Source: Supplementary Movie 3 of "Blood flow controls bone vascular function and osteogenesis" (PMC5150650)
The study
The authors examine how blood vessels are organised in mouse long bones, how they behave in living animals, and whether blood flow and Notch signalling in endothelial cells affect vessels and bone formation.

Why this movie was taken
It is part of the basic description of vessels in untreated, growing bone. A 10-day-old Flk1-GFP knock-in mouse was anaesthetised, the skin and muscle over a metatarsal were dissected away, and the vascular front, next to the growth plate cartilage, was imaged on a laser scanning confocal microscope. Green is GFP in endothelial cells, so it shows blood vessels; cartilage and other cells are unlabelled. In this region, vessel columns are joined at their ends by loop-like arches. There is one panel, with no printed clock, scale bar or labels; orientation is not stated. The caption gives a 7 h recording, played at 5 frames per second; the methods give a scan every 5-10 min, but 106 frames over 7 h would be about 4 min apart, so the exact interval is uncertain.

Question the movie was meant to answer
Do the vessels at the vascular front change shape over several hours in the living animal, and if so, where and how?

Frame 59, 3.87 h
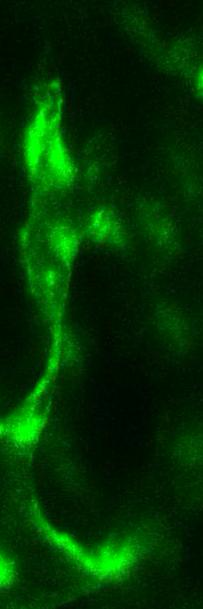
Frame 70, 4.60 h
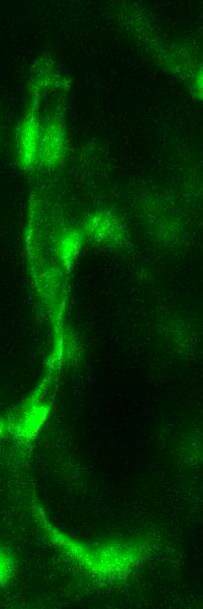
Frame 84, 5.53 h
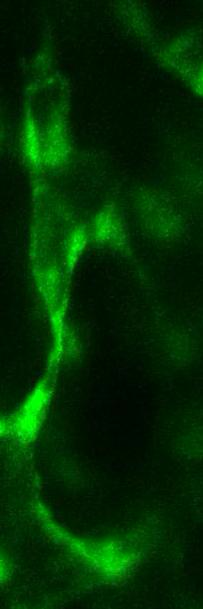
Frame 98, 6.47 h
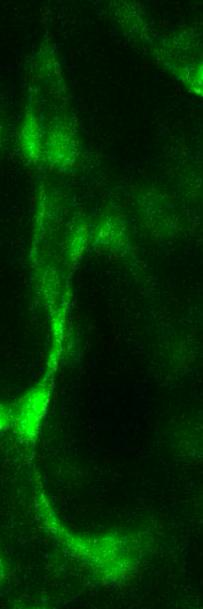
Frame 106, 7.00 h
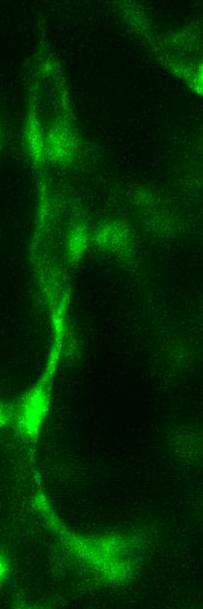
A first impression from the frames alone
The hollow end advances by leapfrogging: membrane protrudes, the old end cap disappears, and the lumen opens behind the new end. Seen: a thin veil stands ahead of the chamber from about 3.6-3.9 h and thickens by 4.40-4.60 h while the transverse cap stays almost fixed until 5.53 h. By 5.80-6.00 h the cap is no longer a distinct line, and the side walls converge under the former veil. At 7.00 h a clear oval lumen ends in a new small cap farther forward. An earlier, similar sequence may be the small meshwork at 3.47-3.87 h that opens into the chamber by 4.60 h. Known: the notes and background cover hollow blunt ends and arches, and lumens elsewhere can expand into protrusions under pressure. Inference: protrusion and lumen inflation may alternate, so the end wall is repeatedly remade instead of being pushed forward as a fixed cap. Tilt of the end cap out of the plane is the main rival.

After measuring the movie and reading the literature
Vessel-bud end wall fades once, behind a veil
In one bone vessel bud of a living mouse the bright line closing its hollow tip faded in place while a thin veil stood ahead of it; this was seen once, in one optical view, so repeated 'leapfrogging' is not shown and the line may simply have left the imaged plane.

What cannot be tested comes first. Whether the end wall dissolved and blood space entered the veil needs neighbouring z-planes, a membrane marker and a tracer; the movie has none. The fade was seen in one event, in one bud.

That bud is a small hollow structure at the vascular front: two bright cell bodies, thin side walls, a bright transverse line at the tip, and a faint spiked veil ahead. The veil is well established by frames 66-71. The line stands at y80-82 from frame 68 to 84, then fades in place within about six frames. At frame 106 an oval dark space ends in a small new line further forward.

The fade is local and real. No field-wide jump accompanies it, and the neck, arch and branch brighten slightly. The cap band keeps 0.23 of its signal, while none of 106 control boxes falls to half. Similar losses do occur at other times, in 11 of 1,999 boxes.

Several measurements count against replacement. The missing signal does not reappear in view. The adjacent cell bodies blur and spread at the same frames, as expected if part of the tip changed depth. The advance is partly undone: the veil peak retreats from y61 to about y72 and the dark front from about y72 to y79. Against my reading, the left wall sharpens rather than blurs, the bud widens briefly as an inflating lumen might, and the new cap lies in the same view.

A repeating cycle has no second example. At frames 64-73 a line forms and moves forward about 10 px as the chamber opens, with no older line vanishing, although global jumps flank this. An earlier chamber closed or was covered by frame 48. In Movie 4 a bright mass opens from behind and leaves a cap that stays in 8 of 8 sampled frames, but for only about 45 min, too short to exclude later loss.

The paper shows this bud in Fig. 3c and reports extension of lumenised, filopodia-bearing buds; I found no account of wall turnover. Its last still resembles frames 84-86, and its labels imply about 5 min per frame (by eye), so the reader's hours are about 20% short.

The nearest mechanism I opened is the zebrafish junction-based lamellipodium, where a protrusion founds a new junction and the old one is pulled forward. Here the line fades where it stands, more slowly. What remains new is one described event; a true protrude-then-open step I put at 15%.

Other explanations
1. True replacement of the end wall with the lumen opening into the veil's base: about 18%. For: dark space extends as the cap goes; transient 6 px widening. Against: 1 event; about half the gain is lost; veil not hollowed but stays bright and condenses. Untested: no tracer.
2. Junction ratchet (junction-based lamellipodia): about 9%. For: double line with a protrusion ahead. Against: those cycle in about 6 min and the rear junction is pulled forward; this line fades in place over about 25-35 min.
3. Whole-field focus or stage change: under 5%. No global jump at frames 83-90; control sharpness stable.
4. Bleaching or display scaling: under 3%. Controls rise 1-7%; 0 of 106 control boxes lose half.

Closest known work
- PMC5150650 (source, opened): same bud; extension, lumen and filopodia reported; cap fading not described.
- PMC6119192 (opened; nearest mechanism): zebrafish junction-based lamellipodia. Same: protrusion ahead of a line, new line in front. Differs: about 6 min cycles, rear junction pulled forward, junction markers; here one slow fade in place, unmarked, in mouse bone.
- PMC11841990 (opened): pressure and actin drive tip-cell protrusion in zebrafish; cites Gebala 2016 for inverse-bleb lumen expansion. No cap turnover in passages read. Gebala 2016 not opened.
- PMC4610218, PMC8799643: search entries only.
Left as new: only the description of one cap fading behind a veil in this bud.

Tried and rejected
- Global refocus, bleaching: rejected as sole causes.
- Earlier meshwork-to-chamber event as a second leapfrog: not supported. Frame by frame, the transverse line forms at about 64-65 and stays present to 73, moving from y91-87 to y80 as the chamber opens; no old transverse cap is seen to vanish. Caveat: whole-field jumps at frames 60-61 and 70-71 flank it, so depth may contribute.
- Movie 4 as repeat or counter-example: weak either way. My first reading, that an existing thin cap was pushed from y140 to y120, was wrong: before frame 25 the peak is the middle of a bright mass. Re-measured, the mass opens from behind, its front edge moves from y114 (f25) to y98-104, and a thin cap then stays at y118-122 in 8 of 8 sampled frames, 29-57. That is about 45 min, shorter than the roughly 80 min the Movie 3 cap stood before fading.
- Movie 1 dextran: inconclusive on whether lumens reach the tips.

